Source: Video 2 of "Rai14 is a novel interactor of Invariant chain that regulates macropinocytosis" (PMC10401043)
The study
The authors looked for proteins that bind Invariant chain (Ii, CD74), a transmembrane chaperone of MHC class II, and study one candidate, Rai14, a poorly characterised protein linked to actin and membrane shaping. They use human melanoma MelJuSo cells as a model of antigen-presenting cells, and mouse dendritic cells.

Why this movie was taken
To compare the two proteins in a living cell. MelJuSo cells were co-transfected with Ii (p33 isoform) and Rai14-GFP; no knockdown. A fluorescent antibody against Ii (M-B741, Alexa Fluor 555) was added to the cells before imaging, so the Ii channel reports antibody-labelled Ii. Left panel: Rai14-GFP in grey. Middle: Ii-555 in grey. Right: merge, Rai14 green, Ii red, overlap yellow. Spinning disk confocal, one frame every 30 s; the clock in the right panel (min:s) runs from 00:00 to 22:30. No scale bar is visible in the frames seen.

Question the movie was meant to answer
Where in the cell are Rai14 and antibody-labelled Ii, and how do their distributions relate to each other over time?

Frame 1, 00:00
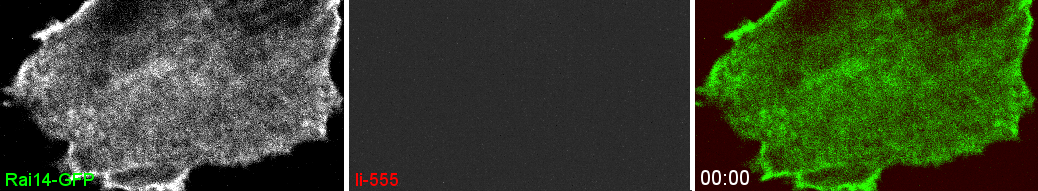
Rai14 in this MelJuSo cell is already concentrated at the cell cortex, while no antibody-labelled Ii can yet be detected. Rai14 carries ankyrin repeats and a long coiled coil and associates with actin, so its GFP fusion should mark regions where actin and membrane are being organised. Here it is strongest along the plasma membrane, including protruding, folded parts of the margin that are probably ruffles, with a weaker grainy signal through the cell body.

Ii normally assembles with MHC class II in the ER and, through dileucine signals in its cytosolic tail, directs the complex to endosomes. In other work, part of the Ii pool reaches them by way of the cell surface, from which clathrin and AP-2 internalise it rapidly. An antibody supplied to a living cell can bind only Ii whose lumenal domain is exposed outside, so the label should follow surface Ii and its endocytic descendants, not the ER pool.

The Ii channel contains only noise, even in the close-up over the cell. This does not show that Ii is absent: the antibody may not yet have bound in detectable amounts. The test is where labelled Ii appears, and whether it meets Rai14 at the cortex, on internal membranes, or not at all.

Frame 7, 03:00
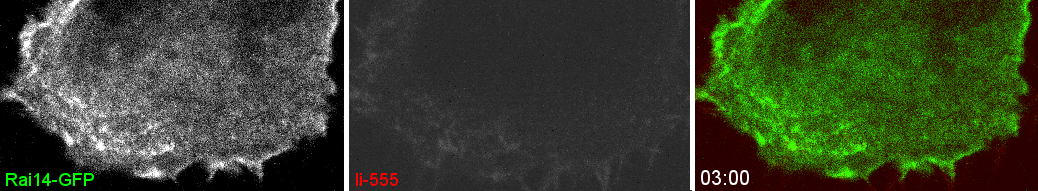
Antibody is now reaching Ii exposed on the surface of this cell: labelled Ii is barely detectable from about 01:00 to 01:30, then builds up to faint wisps and ridges along the margin by 03:00. The interior remains at background, so there is no sign yet of a labelled endosomal pool. The gradual rise fits antibody binding, perhaps helped by fresh Ii arriving from inside; it need not mean that more Ii is at the surface.

The cortex beneath is far quicker. Rai14-rich folds form, curl and vanish between frames 30 s apart, as expected of actin-driven ruffling, and by 02:30 Rai14 also marks ridges and patches set back from the edge, probably ruffles folding inward.

Labelled Ii occupies this same ruffling zone, but it is too weak for the merge to show true overlap. Folded membrane also stacks surface protein, so sharing the zone does not yet indicate binding.

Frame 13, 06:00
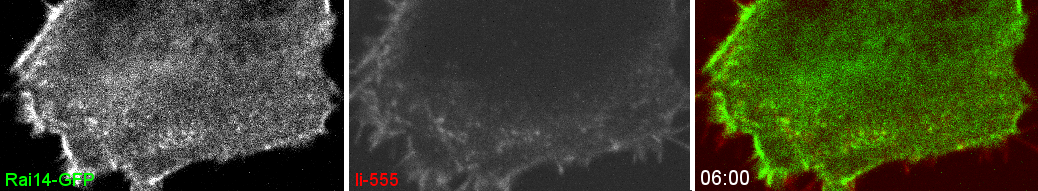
Antibody keeps accumulating on exposed Ii, and the label now shows surface membrane that Rai14 hardly marks. From about 04:00, and clearly by 05:30 to 06:00, labelled Ii lines thin projections reaching beyond the cell body, where Rai14 is faint or undetectable. These are probably filopodia or retraction fibres, so surface Ii does not need concentrated Rai14 around it.

Rai14 instead gathers in broader, short-lived folds. One at the cell's pointed corner curls at 04:00, looks like a closed loop at 04:30 and has lost that form by 05:30; Rai14 then lines a straighter margin beside it. The loop resembles a macropinocytic cup, but no vesicle is seen leaving it.

Just inside the margin, labelled Ii now forms short rods and dots, a few coinciding with Rai14 patches in the merge. They could be surface folds or the first endocytic carriers. The deeper cytoplasm is no longer quite empty: one very faint Ii spot appears there at 05:30 and a few more at 06:00, so the first labelled Ii may already be entering.

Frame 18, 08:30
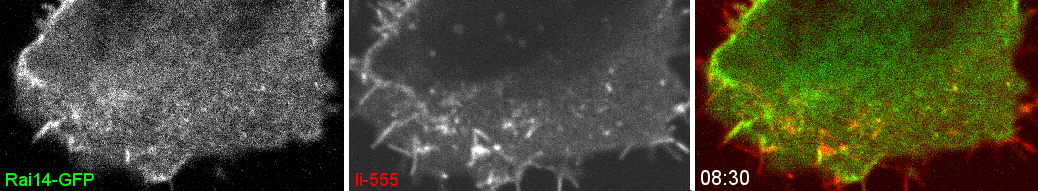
Antibody-labelled Ii is probably entering the cell. The sparse spots first seen in the deep cytoplasm at about 06:00 persist, and by 08:00 to 08:30 they are more numerous, rounder and several times brighter. Early endosomes fit, but none was followed inward from the margin, and vesicles or overlying surface coming into focus could look similar.

Near the margin, labelled Ii goes from dots to bright, branching rods by 07:30 to 08:00, then to fewer, brighter clusters. Actin-driven folding that gathers surface membrane, or clustering by the bivalent antibody, could do this; steady binding alone would not redistribute it.

Rai14 still remodels faster: the pointed corner folds double at 06:30 and is smooth-edged by 07:30. A small Rai14 ring at the margin of the thin, spread part, also lined by Ii, lasts from 07:30 to 08:00, like a cup. Most Ii rods have little Rai14, yet one dot carries both at 08:00 and 08:30, so the two can also share a compact structure. Some projections now carry both, so Rai14 is not excluded from them.

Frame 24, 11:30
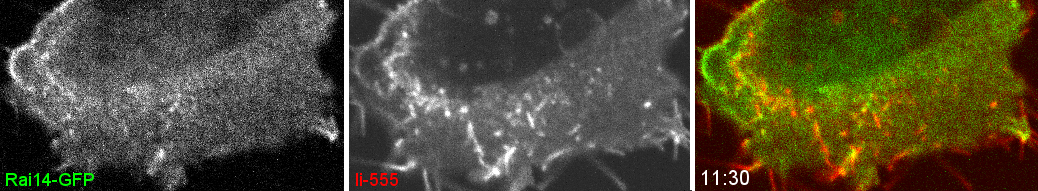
The cell has probably taken a gulp of fluid by macropinocytosis at its pointed corner. A Rai14-rich fold forks by 09:30 and becomes a ring by 10:00, lined by Ii around a dark lumen. Until 11:00 the ring moves inward, its Rai14 fading while its Ii persists; by 11:30 it is no longer distinct. Rai14 may leave as actin disassembles, but the cup could also reopen or leave focus. A neighbouring fold encloses a second space by 11:00.

The dot carrying both proteins moves steadily toward the cell body until 11:00, rounding up as its Ii brightens. At 11:30 a fainter Ii spot lies on its path without Rai14. This fits an early carrier shedding Rai14, though a moving surface fold could mimic it.

Overall Ii signal nearly stops rising after about 10:00, so antibody binding is probably close to saturation. Deep Ii spots are clearer, and by 11:00 to 11:30 Ii faintly lines a round space that has excluded Rai14-GFP since 00:30. Label is therefore reaching a vacuole older than itself, probably by endosome fusion. Neither spots nor rim show evident Rai14.

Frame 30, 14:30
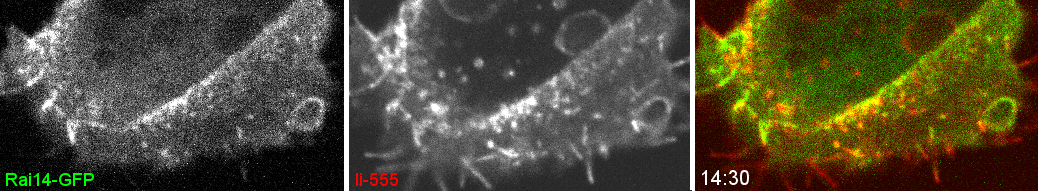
Rai14 and labelled Ii now converge most clearly where the thin, spread part of the cell meets the thicker cell body. From 12:30 Ii rods and dots crowd along this border, and by 13:00 to 14:30 many overlap a sharpening Rai14 line. The border also advances toward the free margin, which itself barely moves, so the thick body is probably spreading over its own thin skirt. Actin-supported folds could hold both proteins there, but membrane seen edge-on would also brighten both, so this is proximity rather than proof of binding.

The cell keeps forming cups. The second space at the pointed corner moves inward and shrinks until 13:00, with Rai14 still on its rim, and is lost by 13:30; Rai14 need not fade before a cup disappears. At the opposite corner, folds seen from 12:30 become a ring by 14:00, lined by both proteins and still open-lumened at 14:30.

Deep inside, the vacuoles' Ii rims become clearer without a Rai14 rim, and the best-seen lumen still excludes Rai14-GFP. Conversely, a straight Rai14 filament lacking Ii lengthens until 13:30, then fades, possibly an actin bundle. Association therefore looks local and selective.

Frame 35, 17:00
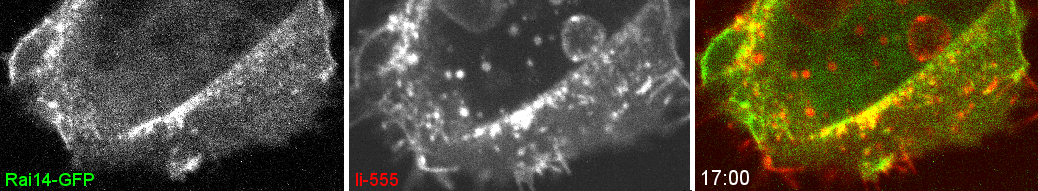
The endosomal route for antibody-labelled Ii is becoming better filled. The deep Ii spots are brighter, and between 16:30 and 17:00 two neighbouring bright ones appear to step inward together from near the crowded margin, as endosomes would. The Ii-lined vacuole contracts slightly while its rim brightens and becomes beaded by 17:00. Fusing endosomes or membrane sorting into patches could explain this; the rim still lacks evident Rai14.

Rai14 stays with surface remodelling. The opposite-corner ring moves inward and loses most of its Rai14 by 15:30, when Ii still outlines it, and is gone by 16:00, consistent with closure or collapse. The pointed corner forms a broad Rai14 loop at 15:00, refolds, and opens another by 17:00, with weaker Ii. A new Rai14-rich fold also emerges from the margin of the thin part at 16:30.

The border of the thicker cell body keeps advancing, and Rai14 and Ii overlap there persists and gains short double-positive branches from 16:00. This zone outlasts individual ruffles, suggesting a renewed fold or membrane-organising site, but still not proving binding.

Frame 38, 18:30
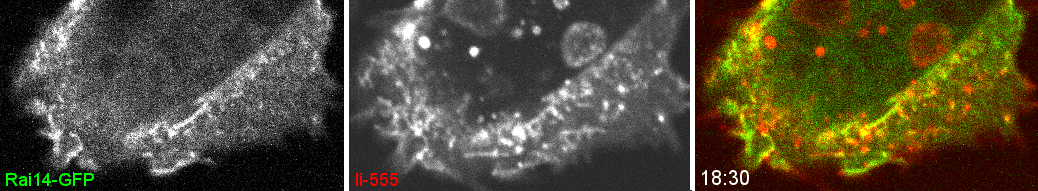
Labelled Ii is being carried deeper into the cell. Three bright spots lie close together at 17:30, but only one remains by 18:00; it continues inward along a nearly straight path toward the larger vacuole until 18:30. It brightens by at least a third, its display partly saturated, so it may have fused with a neighbour, but the others could equally have left focus. These spots show no evident Rai14. The smaller Ii-lined vacuole is teardrop-shaped, its tip toward the crowded border, at 17:30 to 18:00 and then rounds up. A tether is possible, but diffuse Rai14-GFP becomes less excluded from it and Ii spreads across its face, so the plane may also be nearing its membrane.

The border's compact double-positive band loosens abruptly between 17:30 and 18:00 into branching folds reaching toward the free margin, where Rai14 now lines a broad, curved fold. By 18:30 a thin Rai14 line remains, with many Ii clusters beside rather than on it, so this long-lived site is itself remodelled, and overlap depends on local membrane architecture.

The pointed-corner loop collapses into a mesh by 18:00, while new Rai14-rich folds curl at the neighbouring corner.

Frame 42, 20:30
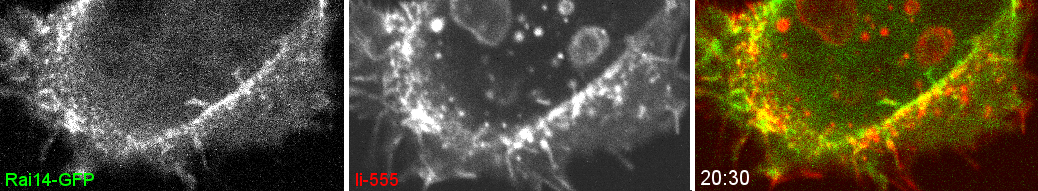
Labelled Ii is probably being delivered into a vacuole by fusion. The bright Ii spot that had been travelling toward the larger vacuole is gone by 19:00, when a bright cap sits on that vacuole's rim where its path leads. The cap fades and spreads by 19:30 while the rim brightens; the vacuole is drawn to a point there at 20:00 and rounds again by 20:30. Docking, fusion and lateral spread explain this order well, though a focus shift could contribute. Neither partner shows evident Rai14. The smaller vacuole's outline shrinks by 20:30, but Ii now covers its face and it excludes Rai14-GFP only weakly, so the plane is probably nearing its top or bottom; true loss of fluid is not shown.

At the cell-body border, scattered Ii clusters draw into a nearly continuous band along the Rai14 line by 20:00 to 20:30, so the loosened site reassembles. A Rai14 spur there carries little Ii, so their match remains incomplete.

The fold at the free margin closes to a ring at 19:00, crumples and is lost by 20:00; thin Ii-rich projections then stand out, some containing Rai14. At the neighbouring corner, dense Rai14 folds open into a ring at 20:00 that is smaller and fainter by 20:30, while the adjacent Rai14 patch overlaps strongly with Ii.

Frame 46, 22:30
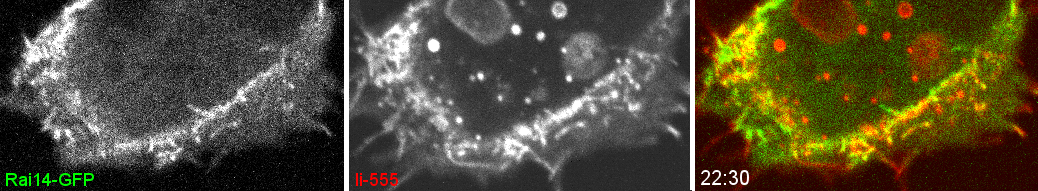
Rai14 and labelled Ii end the movie meeting at the folded surface and parting inside the cell. At the pointed corner, open Rai14 arcs at 21:00 condense by 21:30 into a dense patch that overlaps extensively with Ii through 22:30, probably ruffles collapsing together and stacking their membrane. At the neighbouring corner, a Rai14-rich loop at 21:30 widens into a ring at 22:00 and breaks into fragments by 22:30. No vesicle is seen leaving, so this cup more likely collapsed or reopened than sealed.

The cell-body border persists but is remodelled: the Rai14 line becomes more segmented, while double-positive rods lie along and outside it.

The smaller vacuole looks wider by 22:00, with patchy Ii across its face and almost no exclusion of Rai14-GFP. The plane therefore most likely grazes its membrane, and swelling cannot be judged. Deep Ii spots show no local Rai14 excess, whereas similarly strong Ii spots near the surface often do. This fits Rai14 acting at the cortex, perhaps early in uptake, with Ii continuing into endosomes without it; the movie itself cannot show that Rai14 binds Ii or drives its entry.

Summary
This MelJuSo cell keeps Rai14 at its actin-rich cortex while antibody-labelled Ii passes from the surface to probable endosomes. At 00:00 Rai14 marks the margin and no Ii label is detectable. Antibody binding reveals surface Ii by about 01:30, and by 06:00 Ii lines thin projections and short rods near the margin. Very faint spots appear deep in the cytoplasm at 05:30 to 06:00, then multiply and brighten, as expected of endocytosis. By 11:00 to 11:30 Ii lines a vacuole that had excluded Rai14-GFP since 00:30, so label enters a compartment older than itself. From 17:30 to 19:00 one bright spot travels to a larger vacuole and apparently fuses with it.

Meanwhile Rai14-rich folds form, curl and collapse, often within a minute or so. Some make rings that move inward, as closing macropinocytic cups would. From 12:30 both proteins gather at the border of the thick cell body, which advances over the thin part of the cell until about 18:00, when the band loosens; it reassembles by 20:30 and is segmented at 22:30. The deep compartments never gain evident Rai14.

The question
Rai14 and labelled Ii share the folded cell surface but separate inside the cell. At the periphery their fine patterns correlate throughout (coefficient about 0.5 from 05:30, near zero when one pattern is shifted); deep inside they do not (about 0.05). Overlap is strongest at the cell-body border (14:30, 17:00, 20:30) and in the pointed-corner folds (22:30), yet many projections and rods carry Ii with little Rai14 (06:00, 14:30). Deep Ii spots show no Rai14 excess, whereas similarly strong peripheral spots average a clear one. The movie answers clearly for the main distributions, but only partly for how they relate: stacked membrane can mimic association, most carriers cannot be followed at half-minute intervals, and diffuse Rai14 deep in the cell falls by about a third, so very faint endosomal Rai14 could be missed. It shows neither binding nor a role for Rai14 in Ii uptake.

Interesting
Rai14 lines cup-like rings. Two lose Rai14 before their Ii outline (10:00 to 11:00, 14:30 to 15:30); another keeps it until it vanishes (13:00). A compact dot carrying both proteins also moves inward from 08:00 and lacks Rai14 by 11:30. Rai14 may therefore help shape cups and early carriers and then leave. Confidence is moderate for cups, low for sealing and for the dot being a vesicle. In the study's recording at 1 s intervals, a fold positive for Rai14 and MHC class II curls into a ring in about 15 s, so closure could fall between frames here. Fluorescent dextran with an actin reporter, in faster volume imaging, would test it; Rai14 depletion would test need.

A vacuole present before labelling gains Ii on its rim, and another seems to receive it from a bright spot (18:30 to 19:30). In other work Ii shapes early endosomes and delays transit through them (PMC5371871), so expressed Ii may have produced these vacuoles; older macropinosomes are an alternative. Confidence in fusion is moderate. The smaller vacuole's late change in size is probably a plane effect. Rab5 and EEA1 markers, dextran and lower Ii expression would help separate these.

Surface Ii goes from faint wisps to rods and clusters (06:00 to 08:30). Bivalent antibody could crosslink Ii and alter its uptake, or membrane folds could gather it. Confidence in the clustering is high, in its cause low. Monovalent Fab, a membrane dye and actin inhibitors would discriminate.

